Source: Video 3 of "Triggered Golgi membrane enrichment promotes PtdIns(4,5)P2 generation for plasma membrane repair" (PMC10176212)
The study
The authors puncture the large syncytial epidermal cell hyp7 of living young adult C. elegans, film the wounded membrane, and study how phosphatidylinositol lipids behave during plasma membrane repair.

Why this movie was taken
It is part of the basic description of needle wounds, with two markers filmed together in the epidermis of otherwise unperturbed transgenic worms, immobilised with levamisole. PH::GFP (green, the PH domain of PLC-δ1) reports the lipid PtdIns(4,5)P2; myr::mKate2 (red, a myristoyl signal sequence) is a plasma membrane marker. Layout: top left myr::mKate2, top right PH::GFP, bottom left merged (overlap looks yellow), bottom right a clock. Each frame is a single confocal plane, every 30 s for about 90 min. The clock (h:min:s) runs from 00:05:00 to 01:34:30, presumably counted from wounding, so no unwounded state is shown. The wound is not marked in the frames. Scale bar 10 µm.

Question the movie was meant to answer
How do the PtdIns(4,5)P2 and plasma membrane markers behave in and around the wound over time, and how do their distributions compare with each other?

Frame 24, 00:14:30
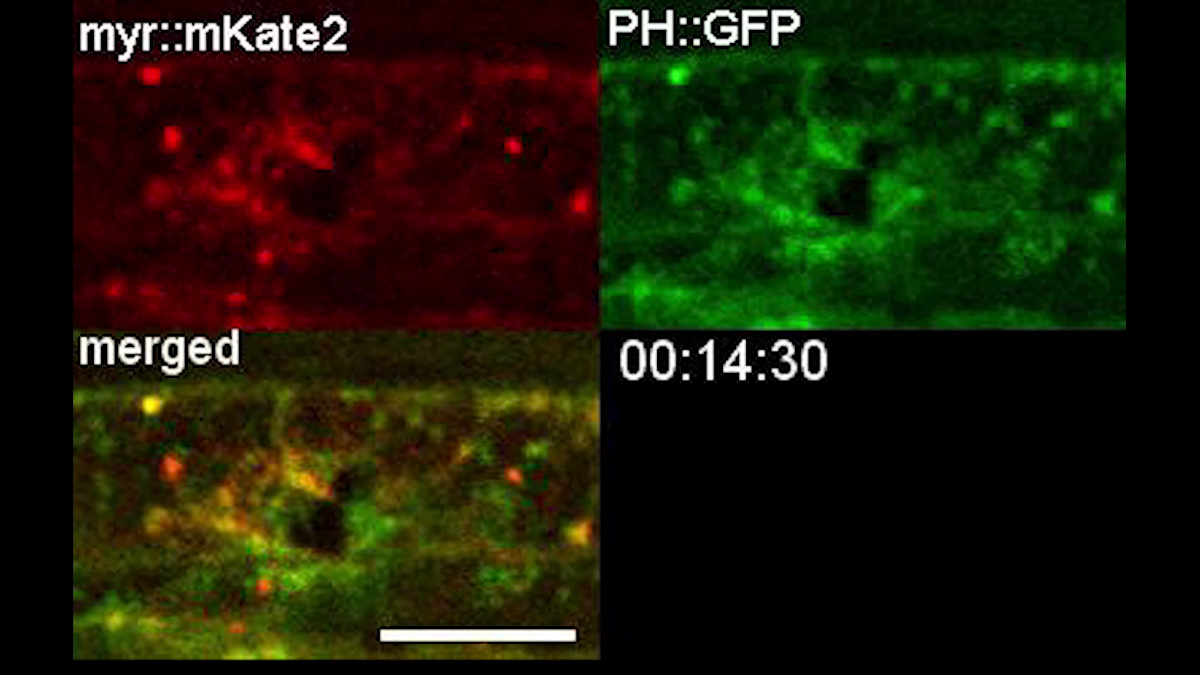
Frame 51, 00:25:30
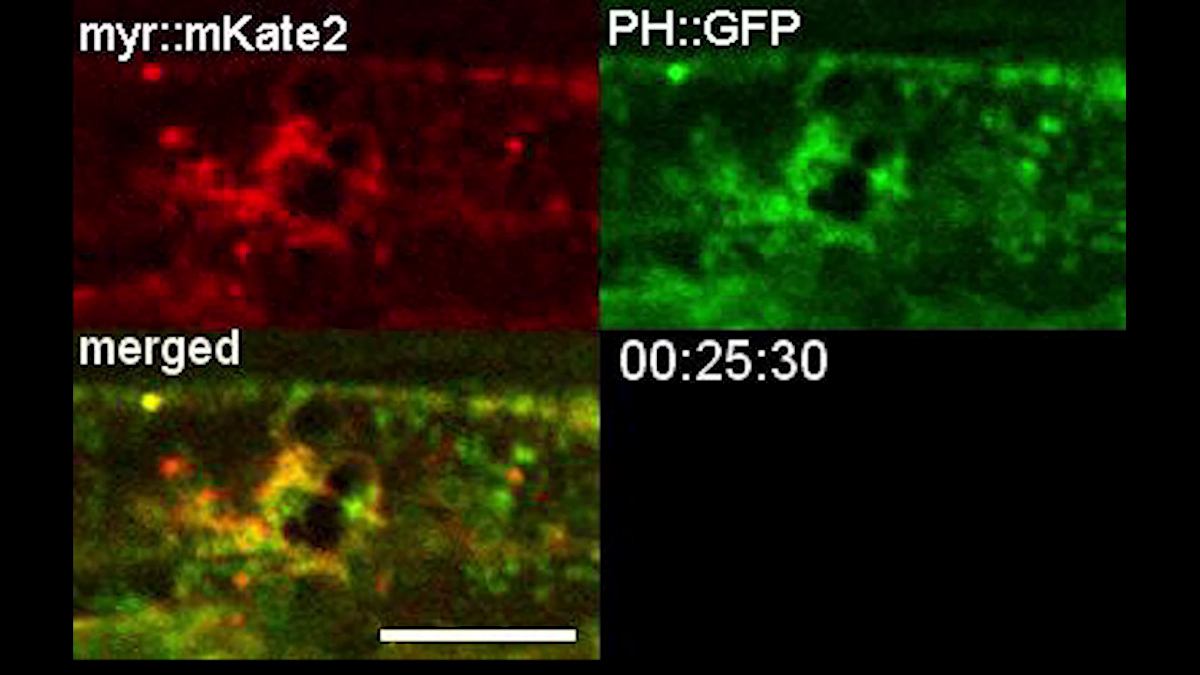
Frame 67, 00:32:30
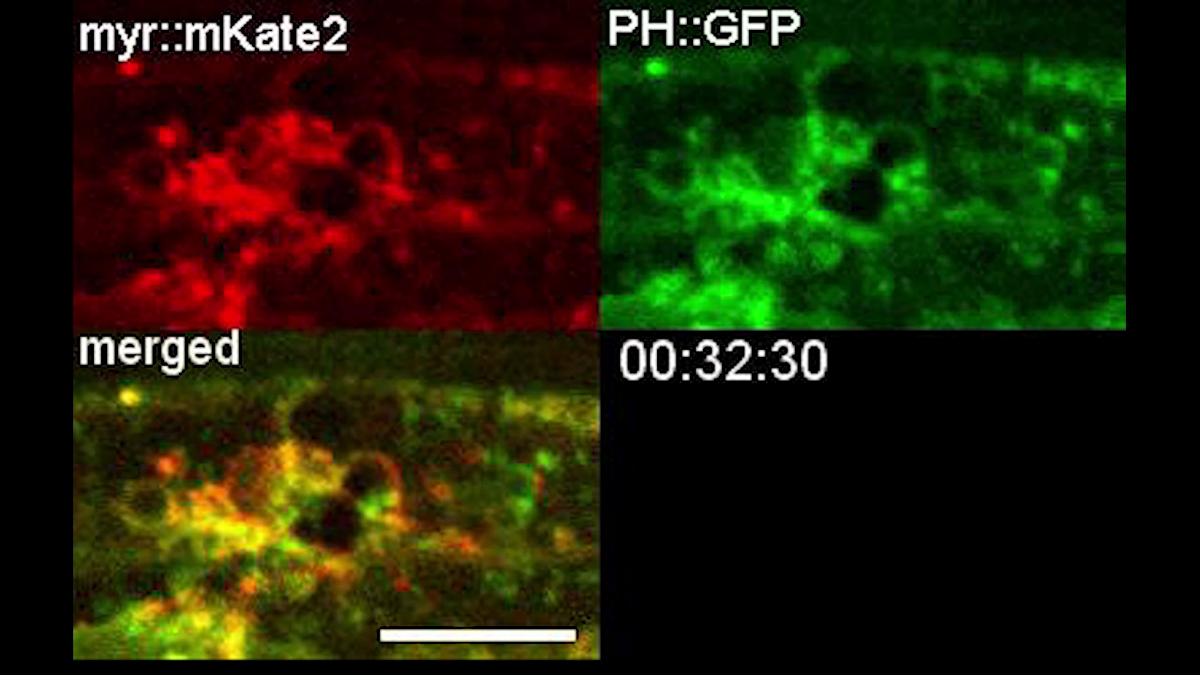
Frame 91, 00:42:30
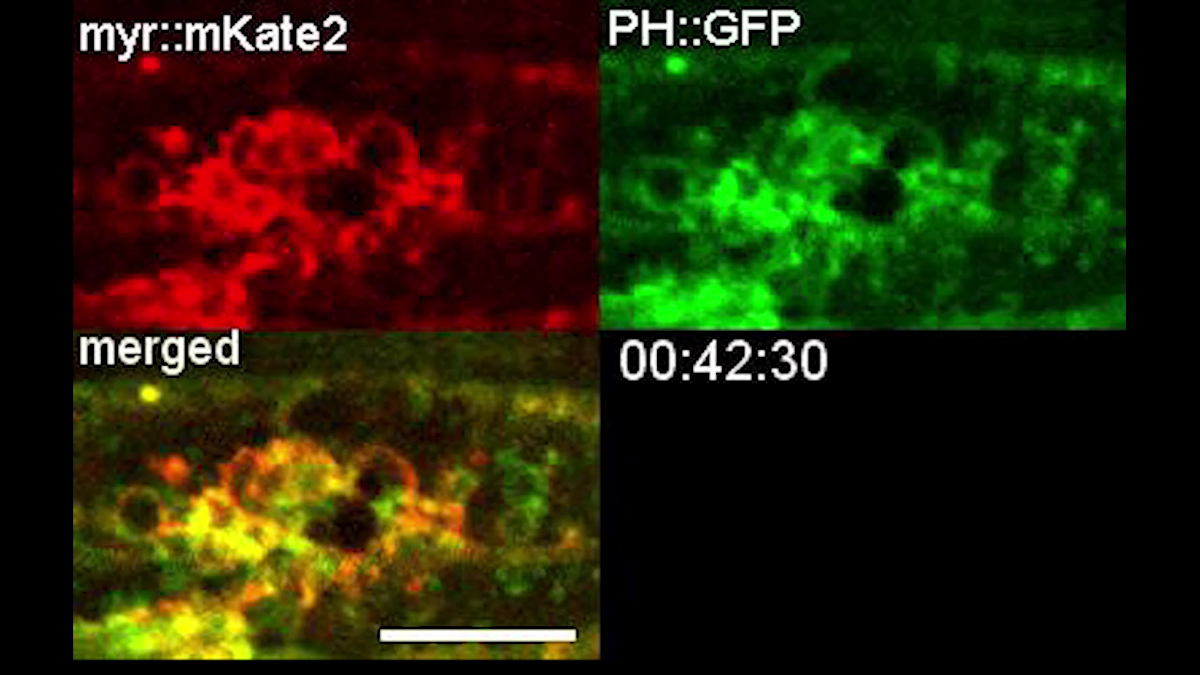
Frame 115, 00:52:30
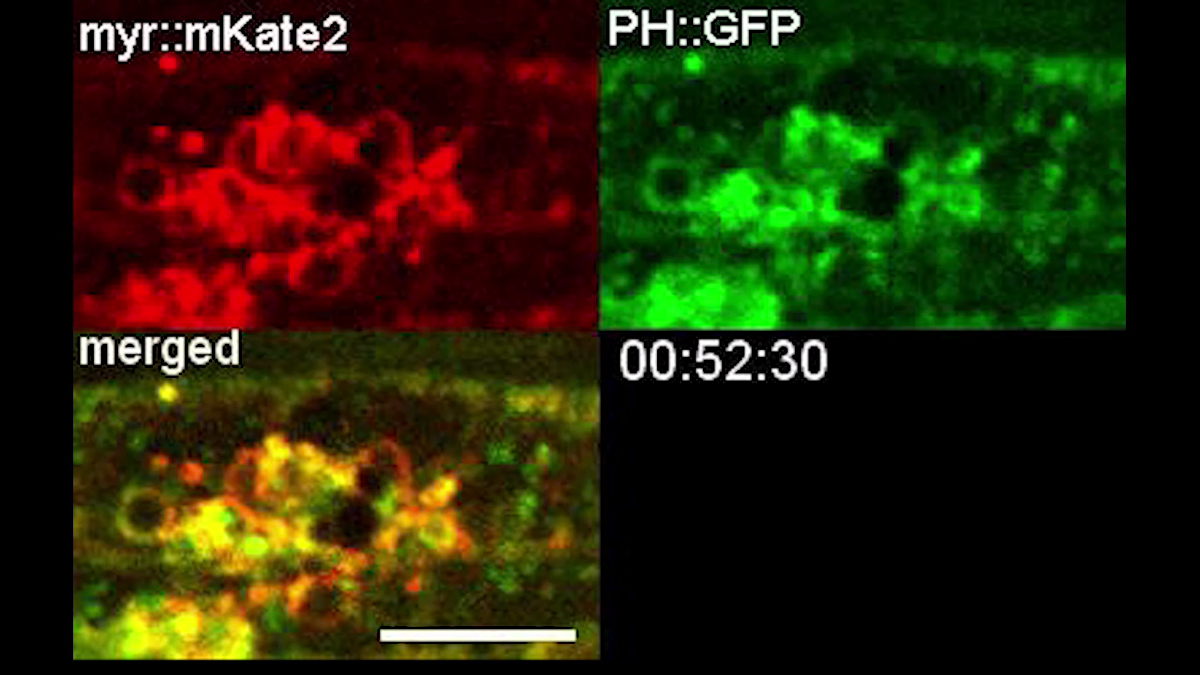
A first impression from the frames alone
A PtdIns(4,5)P2-rich, myr::mKate2-poor patch stays at the junction of hole and compartment for about an hour. Seen: a PH::GFP-dominated patch lies beside the hole at 14:30, is compact at the junction by 25 min, and remains recognisable there through about 01:16, more faintly to the end, while surrounding meshes and walls rearrange and become rich in myr::mKate2. Inference: a fixed place of lipid production or retention, perhaps a diffusion barrier or an actin or fusion platform, would explain this better than lipid carried by passing membrane. The earlier notes mention the spot but do not follow its persistence.

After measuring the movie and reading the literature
A wound-edge spot slow to gain membrane marker
In one filmed needle wound in a worm's skin cell, a spot about a micrometre wide beside the hole shows the lipid probe at ordinary wound-edge brightness but little of the general membrane marker for about an hour, and the marker signal then slowly catches up.

When the worm's skin cell is punctured, two membrane reporters gather round the hole: PH::GFP, which binds the lipid PtdIns(4,5)P2, and myr::mKate2, a general membrane marker. The authors say the two rise together and nearly entirely overlap. The first reader noticed a spot where they do not.

What is missing comes first. This is one patch in one wound; none of the five other movies opened carries the same marker pair. There is no z-stack, no bleaching of the patch, and no actin, kinase or fusogen marker, so the cause is untested.

The spot is real. After registering 180 distinct images to the hole, I found a patch of about 1 um2, green relative to the bright rim in every frame from about 22 to 78 min, its median centre staying within about 0.3 um. Within 3 um of the hole it is the only area to keep that excess in more than 80% of frames between 20 and 70 min. Farther away it is not exceptional: spots on the right are as green or greener, and after about 76 min a site left of the hole is greener. Its onset at 14:30 coincides with a whole-frame jump, possibly focus. Colour misalignment of about 1.5 px inflates the excess somewhat but does not explain it.

What makes it green changes the interpretation. PH::GFP there is no higher than in the rest of the bright rim; myr::mKate2 is less than half the rim value at 36 min, then climbs until the difference almost disappears at about 90 min. So this is a place poor in membrane marker, not one with exceptional lipid. Staying put is supported; a production site gets no support.

Staying put is also ordinary. The PH::GFP rim layout persists in 3 of 3 other movies measured. A long-lived rim spot rich in PH::GFP and poor in its partner appears in Video 6; Video 10 is uncertain because its area is mainly neighbouring membrane. The paper calls PH::GFP accumulation local, and its FRAP shows poor recovery. It marks PH::GFP-only puncta in unwounded skin, so a trapped organelle cluster is a serious rival.

In the same tissue, another group of anchors, one myristoylated and palmitoylated and one PIP2-preferring, keeps a constant ratio at the wound edge, which speaks against general sorting but averages over the edge.

My best account, about 50% and inferred, is an immobile bit of normal repair rim that gains marked membrane late in a corner between two lumens. A lipid domain or fusion platform is possible but unsupported. A z-stack and several wounds with the same markers would decide.

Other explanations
1. Trapped PH-only organelles, about 25%. For: far granules in this movie average log2 ratio 0.6-1.1 through most of it, with spots up to 1.26; Fig. S1A marks PH::GFP-only puncta in unwounded skin; compact ~1 um size. Against: a broad green area seems to compact into the patch, and no vesicle is seen arriving.
2. A specialised site of lipid production, barrier, actin or fusion (first reader), about 8%. For: persistence and local uniqueness; PPK-1 is recruited to wounds (paper text). Against: PH::GFP no higher than elsewhere on the rim, and the difference fades. Untested: no such marker with this pair.
3. Cytoplasmic wedge of unbound PH::GFP, about 8%. For: weak red, wedge position, diffuse start. Against: green about 3x far cytoplasm, punctate.
4. Optical cause (colour shift, saturation, depth), about 9%. Shift and clipping were measured and are too small alone; depth and the 14:30 focus step cannot be excluded in one plane.
5. Different patches passing through: unlikely as whole patches, since the kymograph is continuous; exchange of molecules is untested.

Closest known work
Nearest: PMC10176212 (opened, source). Same: strain, wound type, poorly mobile PH::GFP at rims, PH-only puncta in unwounded skin. Different: claims near-complete colocalisation after wounding and follows no single patch.
PMC13762749 (opened by keyword; ESCRT-III, same tissue): a persistent VPS-32 assembly around the wound, filmed with myr::mKate2; the ratio of a myristoylated/palmitoylated Lyn anchor to a PS/PIP2-preferring KRAS anchor is unchanged at the wound edge. This speaks against general sorting but is an edge average.
PMC7855202 (opened, review): keyword search gave nothing relevant.
Meng et al. 2020 (Dev Cell): seen only as a reference, not opened.
Searches gave no paper on such a patch; hits other than those above were not opened.
Left as new: one micrometre-scale, hour-long exception to near-complete colocalisation, in one wound.

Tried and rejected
Automatic peak-following wandered to the hole rim and a left-hand site, so the 'patch' columns of a check were not used for the patch; the fixed registered site and boxed centroid were used. Because the a check rim mask followed that wandering point, its rim reference can include patch pixels (conservative); a check excludes the patch correctly and gives 0.65 mean excess. First registration attempt failed. Scale-bar pixel count returned 0, so um values are approximate. Colour shift and clipping reduce or do not affect the excess but do not remove it. The left-hand site is weaker at 20-70 min (10 px at >50%) but greener late. V4 and V7 were viewed, not measured. V10 was downgraded from a repeat to uncertain. Fig. S2 and others were left unopened because calls had run out.

